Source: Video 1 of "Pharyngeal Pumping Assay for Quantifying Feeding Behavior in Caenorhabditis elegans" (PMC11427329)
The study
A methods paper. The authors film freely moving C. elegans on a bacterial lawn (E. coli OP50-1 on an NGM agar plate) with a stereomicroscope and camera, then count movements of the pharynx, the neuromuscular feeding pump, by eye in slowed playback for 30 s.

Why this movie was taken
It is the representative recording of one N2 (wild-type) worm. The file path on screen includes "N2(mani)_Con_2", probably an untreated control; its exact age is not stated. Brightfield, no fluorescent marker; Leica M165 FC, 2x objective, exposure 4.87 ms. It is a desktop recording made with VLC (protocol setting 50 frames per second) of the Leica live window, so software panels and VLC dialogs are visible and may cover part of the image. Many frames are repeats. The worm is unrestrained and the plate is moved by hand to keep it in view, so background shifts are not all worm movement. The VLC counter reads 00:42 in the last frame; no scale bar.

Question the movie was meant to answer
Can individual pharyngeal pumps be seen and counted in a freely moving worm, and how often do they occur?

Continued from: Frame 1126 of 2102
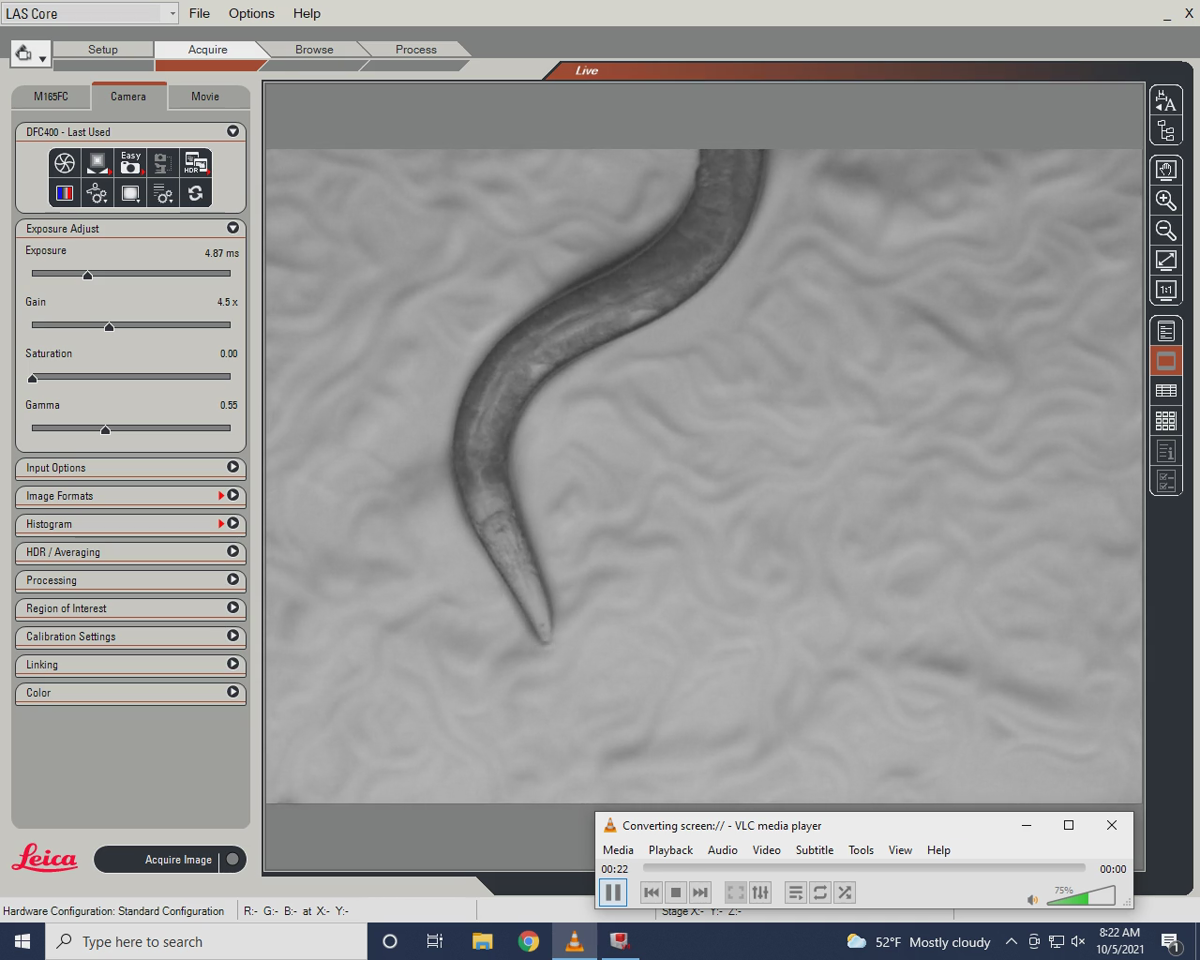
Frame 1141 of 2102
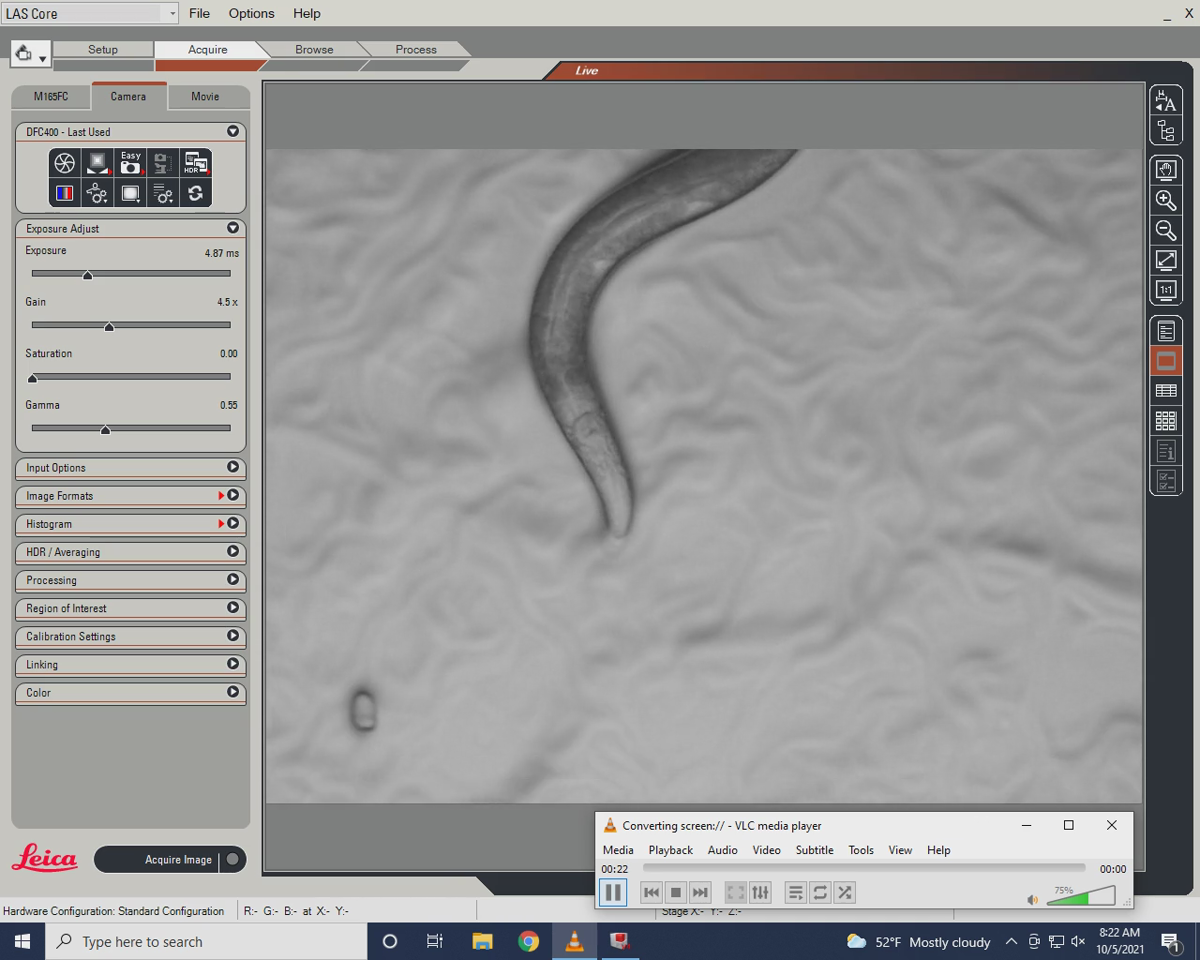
The worm's head muscles are starting the next bend, toward the side opposite the existing curve over the anterior intestine. The tip points obliquely forward for most of this 0.3 s, then turns through a small angle near the end, while the curve behind stays almost fixed on the agar. Muscle balance has therefore probably switched only at the front. Against lawn marks, the terminal bulb advances about 0.3 of a body width, roughly half the earlier cruising pace, so propulsion may not have fully recovered. If the notch seen earlier was the vulva, this new turn is ventral.

The terminal bulb's rounded outline sharpens, probably through slight roll or focus. About one pump could fit at 4 per second, but no grinder stroke can be separated from the turning head.

The small oval entering view as the plate moves is probably an egg: its length is about three-quarters of the worm's body width. This fits a plate carrying egg-laying adults but does not show that this worm laid it.

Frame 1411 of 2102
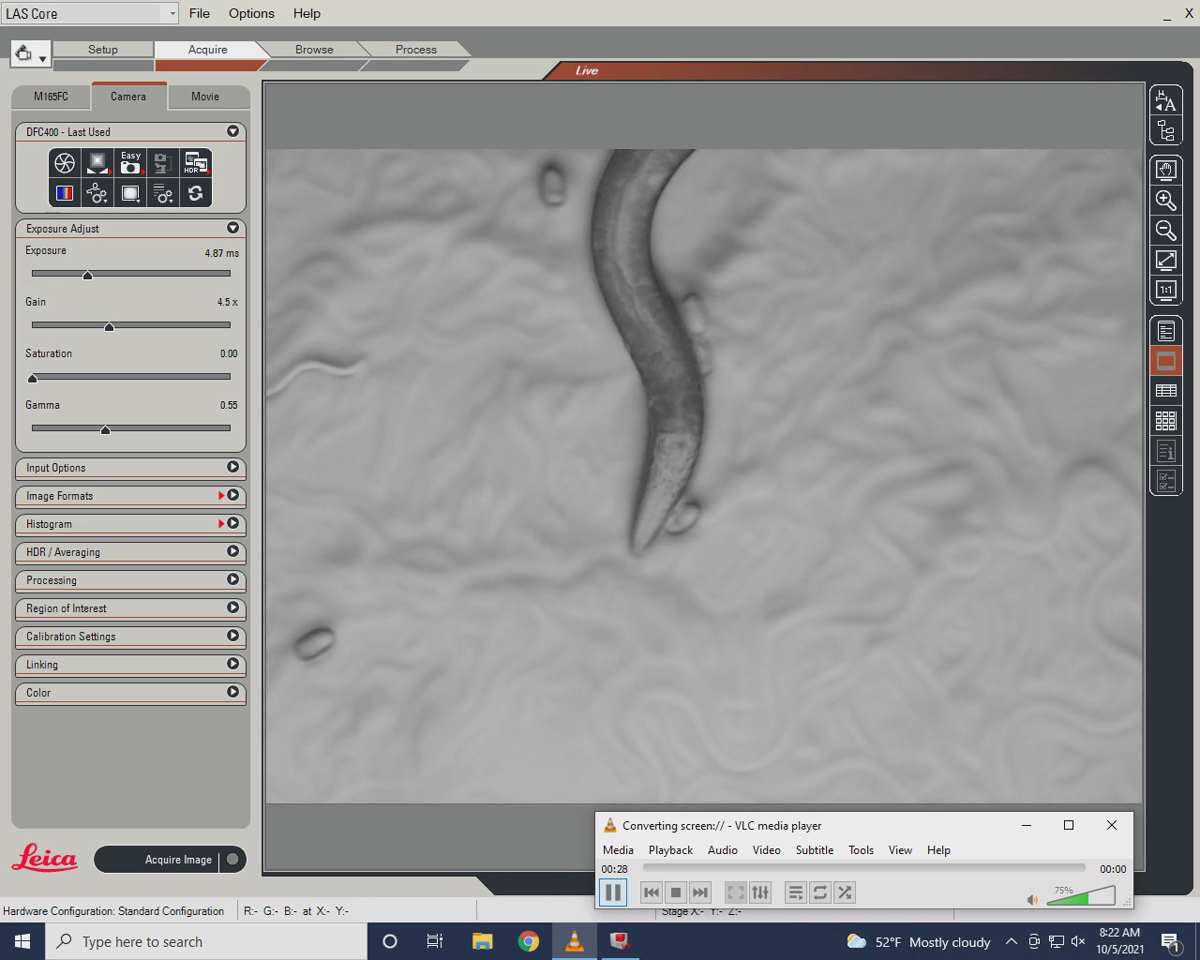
The worm has recovered its full crawling rhythm, then slows in steps as its nose meets eggs on the lawn. Its S-shaped posture with the tip turned ventrally returns after about 4.5 s, matching the earlier 4.4 s cycle. In between, the head swings strongly dorsally and then back, and each bend passes into the intestinal region. The body reaches about 3.5 body widths per second, then falls to half that or less just after the nose reaches a row of eggs, about 2.6 s in. Overall the bulb travels about 10 body widths in 5.4 s, but only about 0.6 in the last 0.9 s. There the tip leaves a second egg that it overlapped and swings ventrally past it, without reversal. Touch at the nose may contribute, but similar slowing occurred earlier without visible contact.

The grinder strokes 4.4 to 4.8 times per second during the fast crawl, and about 4.6 times per second again beside the second egg, so pumping continues while propulsion fails.

A notch again lies about nine body widths behind the mouth, on the predicted ventral side, strengthening its identification as the vulva. Several eggs stay in place as the worm slides by, and a thin form advances over the stationary lawn, so it is probably a young larva.

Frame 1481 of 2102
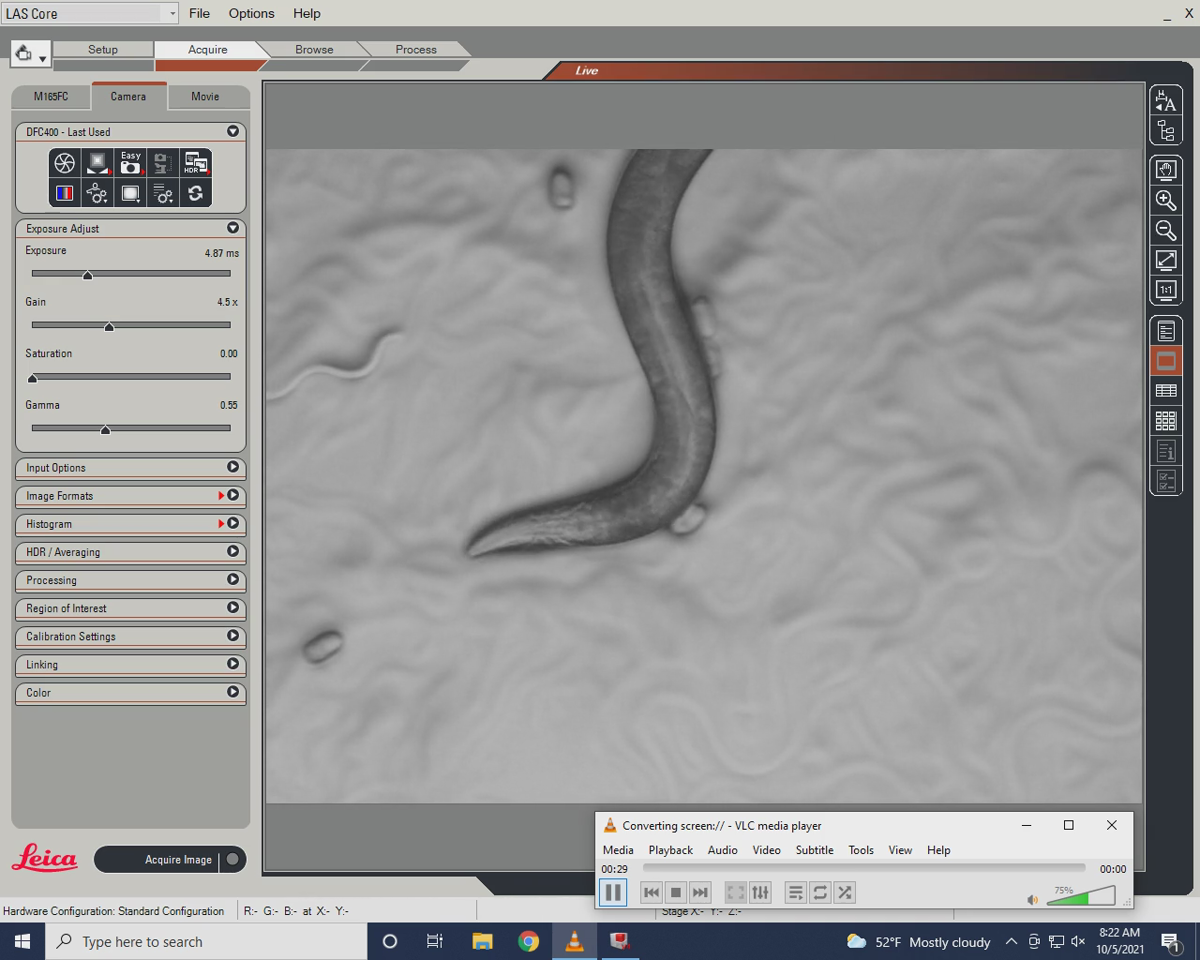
The worm turns its ventral head curl into a propulsive bend and gets past the egg without reversing. Within about 0.25 s the tip bends ventrally while the terminal bulb barely advances. The bulb then speeds up, covering about 0.6 of a body width in the first half of this 1.4 s interval and roughly twice that in the second. The bend, first at the pharynx, now lies over the anterior intestine beside the egg, which stays fixed as the body slides by. Head muscle has probably recruited the body wall behind it through proprioceptive coupling. By the end the tip is turning slightly dorsally, probably the next half-cycle. The egg was therefore no lasting obstacle, though touch could still have contributed to the slowing.

The grinder keeps stroking at about 4.6 per second while the head is held beside the egg, and no change of rate is evident as the body accelerates. The bulb and its dark centre then become indistinct as the pharynx rounds the bend, so the last strokes cannot be followed.

The thin form keeps progressing along its winding path past stationary eggs, so it is very likely a crawling young larva.

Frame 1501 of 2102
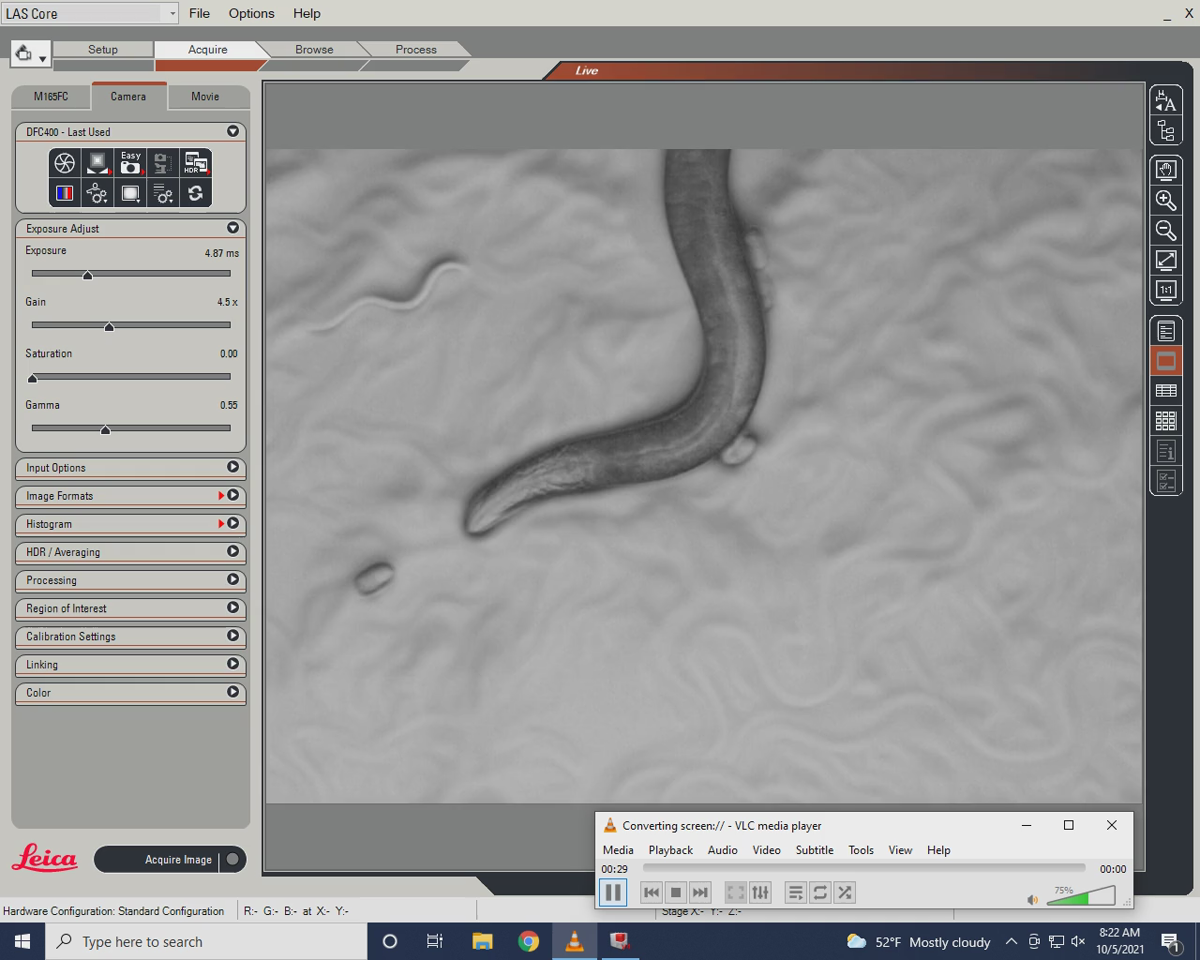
The worm's head muscles are carrying the dorsal turn that had just begun into a clear new bend, while the body wall keeps driving forward. Over about 0.4 s, after allowing for the plate being moved, the tip advances about one body width. That is slightly faster than the earlier cruising average, so propulsion has fully recovered. The ventral curve over the anterior intestine stays beside the same fixed egg as the body slides through it. Contraction therefore probably shifts to the dorsal side only in the head, and has not yet spread backward. The tip closes from about 2.5 to 1.5 body widths from another egg without touching it, so this turn probably belongs to the normal crawling cycle and is not a response to contact.

The pharynx is visible as a paler, streaked region, but its probable grinder remains indistinct. One or two pumps could fit at 4 per second. Even views around 0.1 s apart show no grinder excursion separable from the head turn, so visibility limits counting here, and pumping cannot be judged absent.

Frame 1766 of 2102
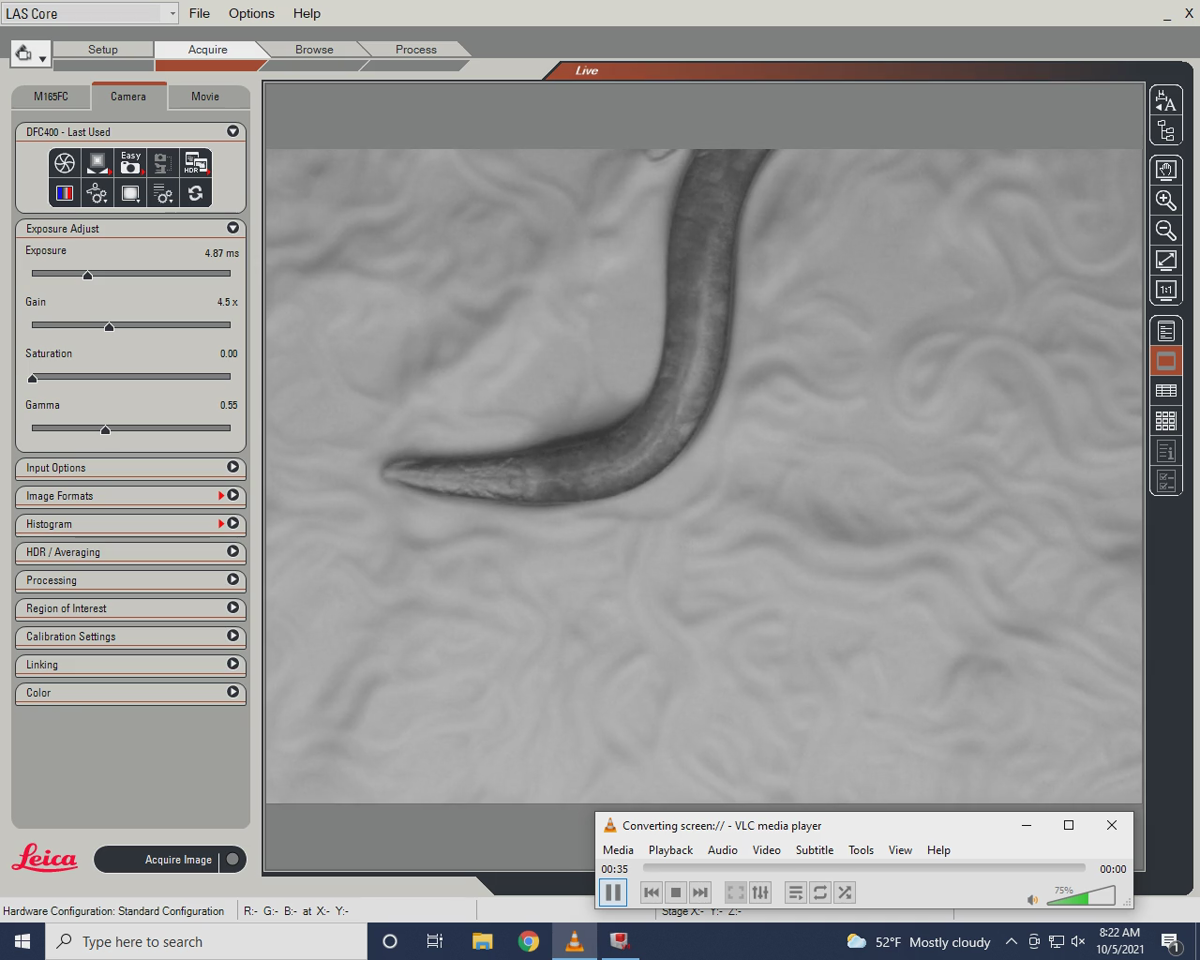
The worm keeps steady forward propulsion but inserts a small extra body wave, and it takes in a second visible particle. The dorsal turn seen earlier carries the head past the second egg without visible contact. By about 1.8 s the tip flicks ventrally, then bends dorsally again. A shallow version of that flick travels back: the dorsal bend over the anterior intestine straightens about 0.3 s later, and more posterior regions follow before dorsal bending returns. The next ventral turn is deeper and passes back in the same way. Deep ventral bends are thus about 5 s apart with a shallow one between them, so the head probably drove a brief, weak contraction that the body still copied. Against the eggs the terminal bulb advances about ten body widths, so the extra wave need not stall crawling.

About 2.8 s in, the nose tip darkens and a dark spot appears just behind the mouth. It hops backward about every 0.24 s and moves about a third of the way to the terminal bulb before the curl hides it. Food fits this, or a small air bubble drawn in at the surface film. The grinder strokes at 4.2 to 4.4 per second around these events, so spot and grinder report the same pump.

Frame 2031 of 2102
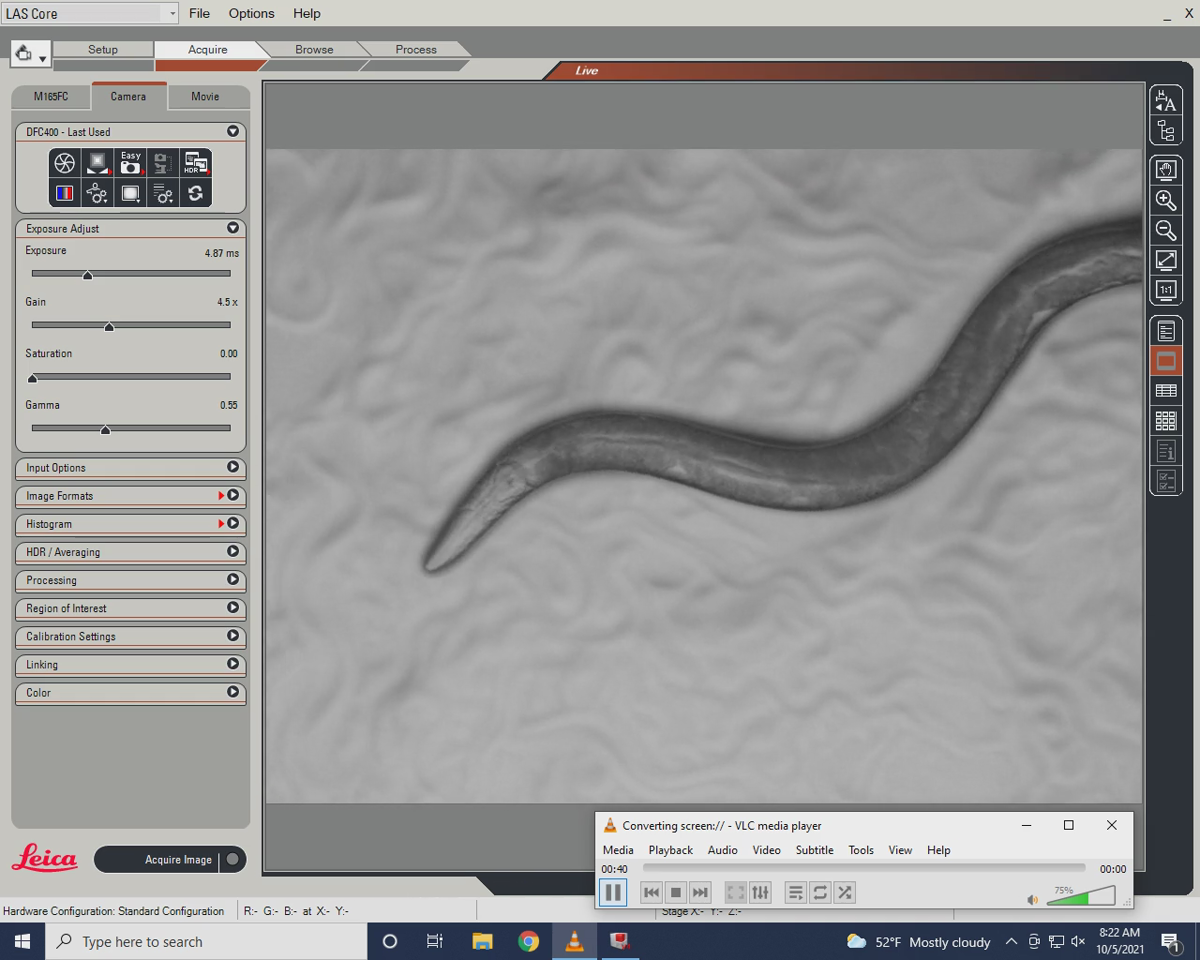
The worm returns to one main head sweep per body wave, so its head oscillator and body-wall muscle run at their usual ratio again. The dorsal turn deepens over about 1.8 s. The head straightens, curls sharply ventrally by about 3.5 s, and then turns dorsally again. This ventral curl spreads at nearly full depth: it moves from the pharynx to the anterior intestine as a dorsal bend forms ahead of it, probably by proprioceptive recruitment of body-wall motor neurons. A similar S-shape returns after a little over 4 s, close to the earlier 4.4 s, which supports reading the last cycle as one with an extra shallow wave inserted. The body slides through its bends at about 2.2 body widths per second, slightly above the earlier cruising pace, without a visible stall.

A small notch again travels with the body on the ventral side, about nine widths behind the mouth, further supporting the vulva; no egg is seen emerging.

The grinder's rhythm is lost for part of the dorsal turn, then becomes clear again over the last 1.2 s at about 4.7 strokes per second. Because the bulb itself is faint in the gap, this looks like a loss of view, and a pause in pumping is not shown.

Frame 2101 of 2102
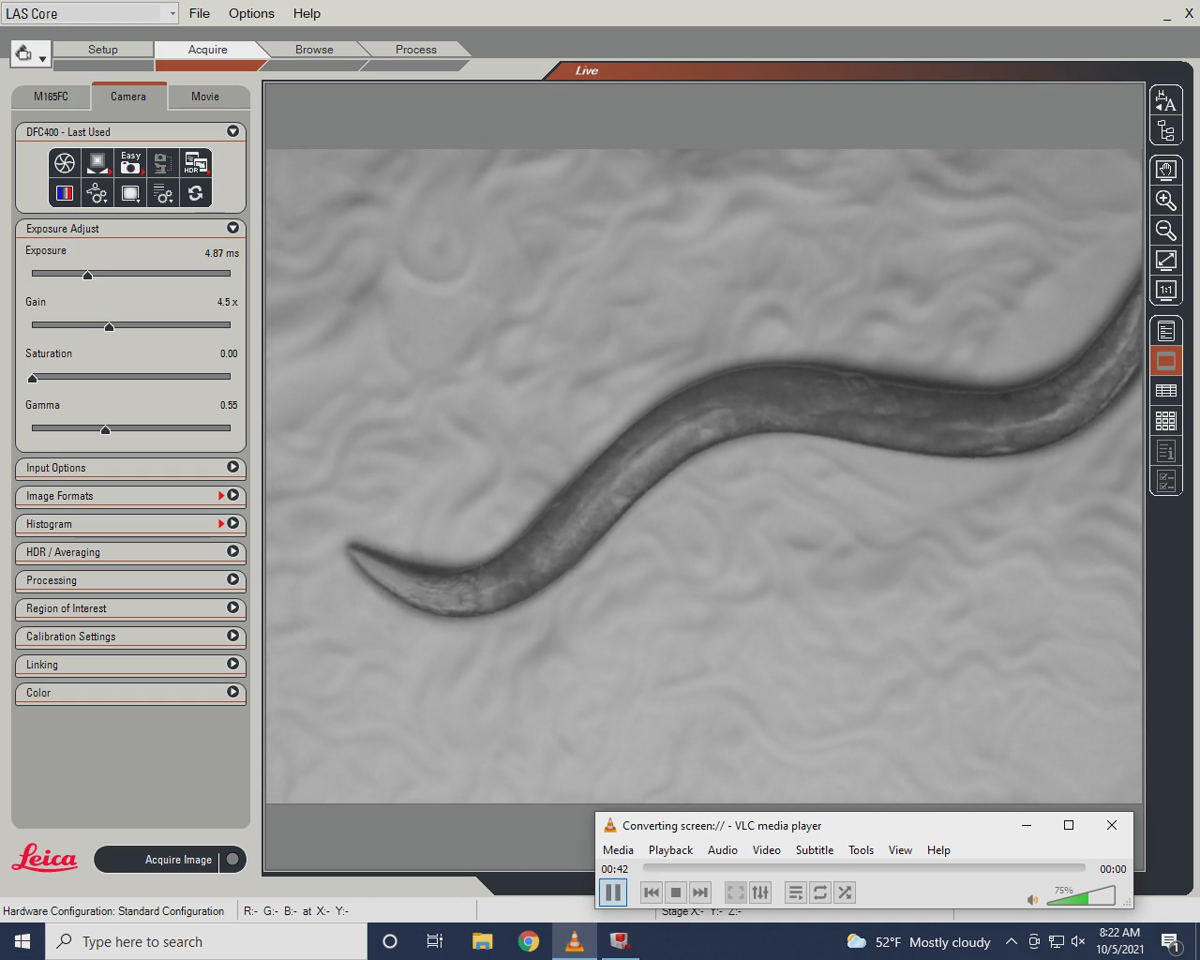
The worm makes a two-step ventral bend while its body-wall wave keeps driving it forward, and it is still pumping. By about 0.5 s the tip turns ventrally, then straightens; only after about 1.0 s does a stronger ventral curl form, spreading over the whole pharynx by the end. The first turn is not simply undone: the pharynx loses its dorsal bend and stays nearly straight until the second turn adds to it. Head muscle may have switched sides in two pulses, and the recording ends too soon to show whether the first one reached the body separately. The dorsal bend meanwhile passes farther back along the intestine. Allowing for plate movement, the terminal bulb advances nearly four body widths in 1.4 s, faster than the earlier cruising pace. A small ventral notch about nine widths behind the mouth again fits the vulva.

The grinder's rhythm, about 4.7 strokes per second, is clear at the start while the head is fairly straight, then fades as the pharynx curls. Cruising, stalled and now accelerating, the worm shows much the same pump rate whenever the bulb can be read, which is what the assay needs for counting in a freely moving animal.

